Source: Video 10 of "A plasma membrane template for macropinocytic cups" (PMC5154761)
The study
The authors use live fluorescence microscopy of the amoeba Dictyostelium discoideum to ask how cells organise actin and its regulators when they take up fluid into large vesicles through cup-shaped extensions of the plasma membrane.

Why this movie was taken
To follow two reporters together over time in a growing (vegetative) cell of the axenic laboratory strain Ax2, which takes up a lot of fluid because it lacks the RasGAP NF1. No drug or stimulus is mentioned. Red is PH-CRAC-RFP, which reports the membrane lipid PIP3. Green is HSPC300-GFP, a subunit of the SCAR/WAVE complex, which promotes actin polymerisation through Arp2/3; the complex is mostly cytosolic unless recruited to the membrane. Layout: top left PIP3, top right SCAR complex, bottom left transmitted light, bottom right red and green overlay. Labels cover the opening frame. Spinning disk confocal; the printed clock (apparently min:sec) reads 04:00 at the end. No scale bar is visible in the frames supplied.

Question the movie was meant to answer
Where is the SCAR reporter relative to the PIP3 reporter during macropinocytosis, and does this change over time?

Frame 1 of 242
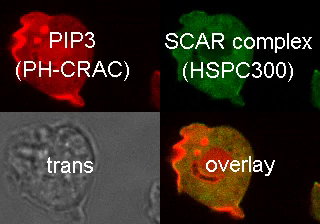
This *Dictyostelium* cell is drinking. In growing amoebae, Ras and PI3-kinase build a patch of PIP3 in the plasma membrane, actin pushes up a ruffle around it, and the resulting cup closes to trap medium in a macropinosome. Because Ax2 lacks the RasGAP NF1, its Ras activity is less restrained, so patches and cups tend to be large. The SCAR complex activates Arp2/3, which nucleates the branched actin that pushes membrane outward. A cup needs a protruding rim around a base that does not advance, so the test is whether SCAR acts across the whole PIP3 domain or only in part of it, and whether that relationship holds as cups grow and close.

The cell already has PIP3 in two separate membrane domains, one along a scalloped, ruffling flank and the other running along a flatter stretch into a small projection, while the rest of its surface has little. Bright PIP3 spots just inside the ruffles are probably newly internalised macropinosomes, though folds cut in cross-section would look similar. HSPC300 remains mostly cytosolic, is depleted from what is probably the nucleus, and shows no comparable enrichment on the PIP3 membrane. Any SCAR at the edge is faint, so its position cannot yet be judged from one plane.

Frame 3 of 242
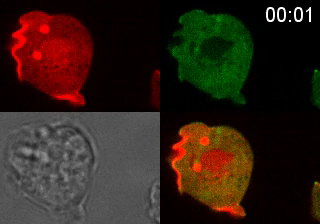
The cell holds both PIP3 domains almost unchanged over this second, so the lipid patches outlast fast molecular exchange and are probably being sustained by continued Ras and PI3-kinase activity. The scalloped flank and the base of the small projection keep their strong PH-CRAC, with no cup visibly closing. HSPC300 is still mostly cytosolic, and its faint line at the projection's neck is lost in the current frame, too weak and brief to count as SCAR recruitment or release.

The two internal PIP3 bodies persist apart from the ruffled edge, and the one nearer the nucleus looks larger and brighter. That fits small macropinosomes, one moving further into the plane, but neither was seen pinching off. The curved compartment beside the nucleus, which excluded both reporters, has almost vanished, perhaps a contractile vacuole element emptying or leaving the plane. The PH-CRAC colour dominating the nucleus in the overlay mainly reflects HSPC300 exclusion, not a PIP3 pool.

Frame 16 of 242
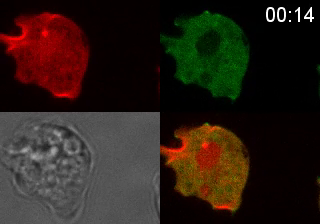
The cell is remodelling its ruffled flank into a deeper cup, and its PIP3 domain shrinks locally rather than everywhere. Over the first few seconds the scallops fold into a narrow, PIP3-lined pocket. By 10 s its inner end looks like a closed loop, then it blurs away, so it may have sealed or slipped out of plane. Beside it, PIP3 now lines a wider concave pit and a projection reaching outward. The lower flank loses its PIP3 between about 7 and 10 s yet stays indented, so lipid loss need not flatten the membrane at once.

The first hints of SCAR at rims come here. HSPC300 brightens on the tip of one scallop at 4-5 s, then most clearly, to about 1.5-1.7 times the cytosol at 10-12 s, on the point at the lower end of the flank, just as PIP3 leaves there. SCAR can therefore sit on a protruding edge with little PIP3. At the other domain, the projection draws back, leaving PIP3 on a flat, slightly hollow base with faint HSPC300 at its outer corner. None of these spots follows the PIP3-rich base.

One internal PIP3 body is almost gone by 4 s and the other shrinks, consistent with PIP3 turnover on macropinosomes or movement out of plane.

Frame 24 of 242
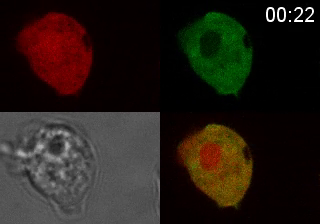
The cell is dismantling its smaller PIP3 domain while the flank that lost PIP3 earlier now smooths out. PH-CRAC on the flat base thins steadily from 14 to 19 s and is nearly gone by 22 s, consistent with PI3-kinase activity falling behind lipid breakdown. HSPC300 stays at the base's outer corner, on a tiny spike, and a faint line of it may remain along the base from 21 s. SCAR at a rim can therefore outlast strong PIP3, though the signal is near the detection limit. The indented flank fills out several seconds after its PIP3 went, so shape lags lipid.

The main cup keeps intense PIP3 until 19 s, then disappears from the fluorescence by 21 s. I would not call this closure: the whole outline changes at once, and transmitted light still shows material projecting there, so the plane probably shifted. The remaining internal PIP3 body is gone by 17 s. A rounded vacuole excluding both reporters appears at the opposite edge, possibly contractile vacuole.

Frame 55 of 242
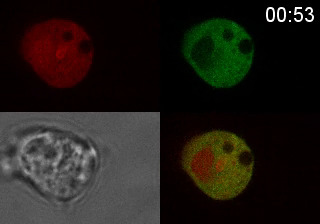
The cell pauses its cup-making, at least in this plane. The last projection has drawn in by about 27 s, taking its spike and HSPC300 enrichment with it, so any SCAR that outlasted PIP3 did so by only a few seconds. The cell then rounds up without a clear PIP3 patch or SCAR-rich rim. With neither the lipid domain nor the actin activator at the edge, a smooth outline is expected, though transmitted light still shows material on the formerly ruffled side, so cups may persist at another height. Whole-cell PH-CRAC dims steadily while HSPC300 holds level, so the dimming is probably bleaching rather than PIP3 loss.

Inside, a small bright PIP3 ring with no matching HSPC300 appears beside the nucleus within a second or two, at 49-50 s, stretches at 52 s and is smaller by 53 s. It is probably a macropinosome entering the plane, since no cup was seen closing there. The peripheral vacuole enlarges and a second joins it by about 40 s, while another appears near the opposite side at 33 s and is gone by 44 s. Without PIP3 coats, these could be older macropinosomes or contractile vacuoles.

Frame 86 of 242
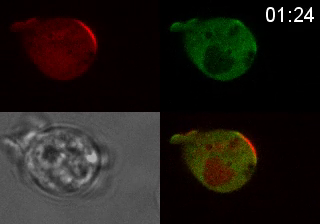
The cell starts a new PIP3 patch, and this one begins to separate the two reporters. PH-CRAC and HSPC300 rise together along one stretch of edge at 1:13-1:15, so neither clearly leads at this time resolution. From 1:15 to 1:18 SCAR lies along most of the strengthening PIP3 crescent. From about 1:17 HSPC300 begins to favour the crescent's two ends, and by 1:21-1:24 it has fallen to near-cytosolic levels in the middle while the ends stay at about 1.7-1.9 times the cytosol. SCAR therefore clears from the patch centre to its border within about 5 s, as PIP3 reaches more than three times the cytosolic signal, which would drive actin at the future rim and leave the base behind. The membrane is still convex, so no cup has formed in this plane.

On the opposite side, a projection appears between 1:20 and 1:24 with HSPC300 at its tip and PIP3 along its neck. Transmitted light showed material there earlier, so it may have entered the plane.

Inside, a bright PIP3 body beside the nucleus at 1:03 resolves into a ring around a reporter-free lumen by 1:05, leaves the section at 1:07, and a smaller, fainter ring lies there at 1:09. It is probably one macropinosome moving through the plane and perhaps losing PIP3.

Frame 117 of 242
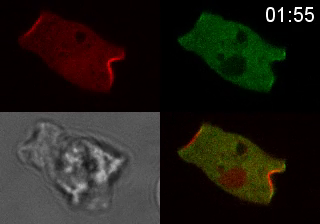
The cell now runs two cups at opposite ends, and both show the clearest split so far: PIP3 lines the base while SCAR marks the lips. From the earlier projection's neck, a PIP3 patch spreads across one end between 1:29 and 1:39 and hollows by 1:45 as small lips grow from its borders. HSPC300 is faintly enriched on those corners, and the PIP3-lined base falls behind them, as expected if Arp2/3-driven actin pushes mainly at the rim. By 1:55 this cup is shallower, with no closure seen.

The earlier convex crescent fails without hollowing in this plane. Its PIP3 shrinks from about 1:30 and reaches cytosolic levels by 1:41, while HSPC300 spreads inward from the ends until it covers the whole former patch, still about 1.4 times the cytosol at 1:41 and fading only by about 1:48. So SCAR outlasts PIP3 here by several seconds, and the border seems to collapse inward as the lipid domain shrinks. Cups most often fail in this way in three-dimensional imaging, their PIP3 domain simply fading (PMC7614961).

A ruffle carrying both reporters appears at the opposite end at 1:48-1:50. By 1:55 it is a deep PIP3-lined notch with HSPC300 strongest at the lip tips. Transmitted light already showed material there, so some of it probably entered the plane.

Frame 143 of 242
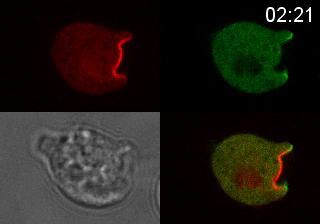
One cup deepens while the other subsides. At the deepening end, the notch first opens into a broad, shallow PIP3-lined face by 2:04. From about 2:08 both borders grow into distinct lips while the base stays back. HSPC300 sharpens at both lip tips and stays there through 2:21, whereas the base keeps intense PIP3 with little SCAR. PIP3 continues up the inner faces of the lips to meet or slightly overlap the SCAR zone. Lasting more than 15 s as the lips lengthen, this is the strongest evidence yet that SCAR drives protrusion at the PIP3 border. The lips have not converged, so the cup remains open.

The opposite cup flattens and its PIP3 fades between about 2:04 and 2:09. HSPC300, until then mainly at one corner, extends as a faint line across the edge at 2:05-2:09, repeating the inward spread of SCAR seen when the earlier crescent failed. The end then rounds and leaves the section by 2:21, but transmitted light still shows the lobe, so full retraction is not established. Competition between the cups for Ras or actin regulators is possible, but untested here.

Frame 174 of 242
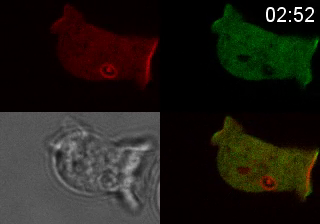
The cell closes a PIP3-lined loop in this plane, possibly completing a gulp, and is now building another cup. From 2:24 the lips curl towards each other with HSPC300 on their tips, and by 2:27 a SCAR-marked wall spans the mouth. At 2:28-2:29 PIP3 surrounds the trapped space, which lies behind cytoplasm and an outer edge that keeps HSPC300. It shrinks to a tiny ring at 2:30 and is gone by 2:31, with SCAR still along the leading edge. That fits closure at the lips, but transmitted light still shows wide lips and the opposite lobe enters the section in the same seconds, so the plane may have slid past the cup's cavity.

A different PIP3 body lies near the nucleus at 2:31-2:38. Scattered PIP3 bodies precede a larger PIP3-coated, HSPC300-free vesicle at 2:46-2:47, very probably a young macropinosome; its link to the closing loop was not seen. From 2:47 PIP3 spreads across the leading face as a new concave base, and HSPC300, until then along the whole narrow tip, moves mainly to the corners.

The opposite lobe is back from 2:27-2:29 with SCAR at its edge. PIP3 strengthens between its SCAR-marked corners from about 2:40, then weakens by 2:52.

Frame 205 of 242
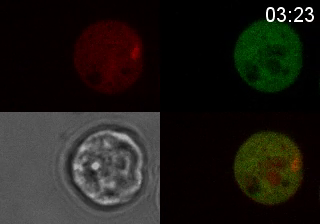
The cell closes its broad cup, the movie's clearest closure. From 2:57 to 3:07, PIP3 spans the leading face while HSPC300 stays concentrated at its two corners, so the SCAR-at-rim, PIP3-at-base arrangement persists. From about 3:08 the base buckles inward and SCAR-tipped lips curl over it. By 3:18 a medium-filled space lies between the intensely PIP3-rich base and a thin outer wall carrying HSPC300, and a gap in that wall is still visible at 3:19. At 3:20 PIP3 surrounds the whole space, with HSPC300 on the outer side only. At 3:21 the PIP3 loop is smaller and just inside the edge, and the SCAR rim has already gone. By 3:22-3:23 only a small PIP3 patch is left. So SCAR leaves within about a second of sealing, before PIP3 does. The lips disappear and the whole cell rounds up in transmitted light over the same seconds, which supports sealing. The last shrinkage of the loop probably includes movement out of plane, since no vesicle is followed into the cell.

The earlier macropinosome's PIP3 ring fades from 2:57 to a faint rim on a vacuole at 3:06, then is lost. The opposite lobe has no renewed PIP3 or SCAR; transmitted light shows it shrinking to a small rounded body that is drawn in by about 3:21, so this time it has really retracted.

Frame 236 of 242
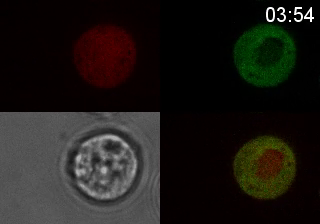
The cell comes to rest after its last gulp, clearing PIP3 from the edge within about 10 s. The small PH-CRAC patch is only a trace by 3:25-3:30 and gone by 3:31, consistent with lipid breakdown outrunning PI3-kinase. In other work too, PIP3 left in the plasma membrane after a lip closure fades away (PMC7614961). HSPC300 stays cytosolic with no rim. As the dent beside the patch fills out, the cell rounds up, and this time transmitted light shows no large lobe, so the pause is more convincing than the first.

A vacuole excluding both reporters lies just inside the old cup site at 3:28. A similar vacuole already lay behind the cup base at 3:19, while the cup was still open, so this is probably an older compartment and not the new macropinosome, whose fate is not visible. The larger peripheral vacuole persists until about 3:47 and vanishes within 2-3 s, through contractile vacuole emptying or movement out of plane. The nucleus becomes a broad HSPC300-poor area containing diffuse PH-CRAC.

Losing both membrane signals together with the ruffles supports local, transient assembly: in the mature cups seen here, SCAR marked the rim around a PIP3-rich base.

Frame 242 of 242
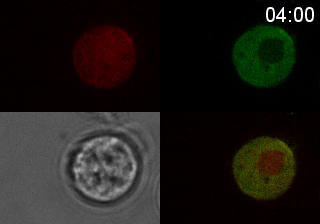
The cell may be ending its pause. A slight PH-CRAC rise begins at 3:57 along a short stretch of membrane near the nucleus, and at 3:59 PH-CRAC and HSPC300 both stand out there, at about 1.4 and 1.6 times the cytosol. The last two frames are the same image, so this rests on a single time point. The outline there is still convex, but transmitted light hints at thin material just outside it. This resembles the patch that began at 1:14-1:18, when both reporters rose together on the membrane before SCAR became concentrated at the ends. It is probably a young patch, but the movie ends too soon to see whether it forms a rim.

Inside, organelles keep moving: the HSPC300-poor nuclear area becomes rounder and more compact, and small reporter-free vacuoles come into view, through movement or a change of plane.

Overall, the relationship changes with stage: the reporters overlap in early patches, then SCAR marks the lips of open cups while PIP3 fills the base. In patches that fail, SCAR spreads inward and outlasts PIP3 by seconds. At the clearest closure SCAR left first.

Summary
A growing *Dictyostelium* cell drinks by building PIP3 patches, probably through Ras and PI3-kinase, and raising actin-driven lips around them. PH-CRAC reports the lipid and HSPC300 the SCAR complex, which activates Arp2/3. The cell began with two PIP3 domains. One was lost by 0:22, and the other left the section at about the same time, probably through a focus shift. After a pause in this plane, a new patch rose from 1:14, gathered SCAR at its ends by 1:21-1:24, and lost its PIP3 by 1:41 without hollowing. By 1:55 PIP3-lined cups stood at opposite ends of the cell. One deepened, its SCAR-tipped lips growing from 2:08 and meeting around a PIP3-lined space at 2:28-2:30, by closure or a shift of plane. The other lost its PIP3 by 2:09, but that end was active again from about 2:29. A PIP3-ringed vesicle, probably a young macropinosome, was inside by 2:47 and had lost its ring by about 3:07. Another broad cup folded over from 3:08 and closed into a complete PIP3 loop at 3:20-3:21, though no vesicle was followed inward. The cell then rounded up, with a possible faint new patch at 3:59.

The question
In open cups, SCAR sits at the lips, bordering a PIP3 domain that fills the base and runs up the inner lip faces. The movie answers this clearly: 1:55 (frame 117), 2:08-2:21 (to frame 143) and 2:52-3:07 (from frame 174) show it repeatedly. The base is not wholly free of SCAR, and the two signals meet or slightly overlap near the rim. The relationship also changes over time. Both reporters rose together and shared an early patch at 1:14-1:18, then SCAR cleared to its ends by 1:21-1:24 (frame 86). SCAR followed the advancing lips, remained on the outer wall at 3:20 and was gone by 3:21, when PIP3 still ringed the enclosed space. In two failing patches it did the reverse, spreading across the edge as PIP3 faded. This fits three-dimensional imaging, in which SCAR/WAVE rings PIP3 domains from their origin through to closure (PMC7614961). One optical plane leaves the fate of the closed compartments uncertain.

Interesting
1. A PIP3 patch with SCAR at its ends faded without becoming a cup (1:30-1:41). Fading of the PIP3 domain is the commonest way cups fail in other work (PMC7614961), so a threshold of size, duration or actin assembly may decide. I am moderately sure within this plane. Fast volumetric imaging with an actin reporter could compare patches that fail with those that succeed.

2. SCAR outlasted PIP3 when patches failed. HSPC300 was still about 1.4 times the cytosol along the former patch at 1:41, when PIP3 had reached cytosolic levels, and faded only by about 1:48; weaker examples are 0:10-0:12, 0:21-0:22 and 2:05-2:09. SCAR may therefore be controlled partly independently of current PIP3, perhaps through Rac, or its border may simply collapse inward. Confidence is moderate for 1:41 and low for the rest, because the reporters may differ in sensitivity. Swapped fluorophores, a Rac reporter and acute PI3-kinase inhibition would test it.

3. The cell alternated between cups at opposite ends and rounded pauses (about 0:27-1:13 and 3:31-3:57). Whole-cell excitability, or a limited supply of membrane or regulators, could set this rhythm. The late pause is fairly convincing, the early one less so, and any rhythm is a guess from one cell. Long volumetric recordings of many cells with a Ras reporter, with and without NF1, would test it.

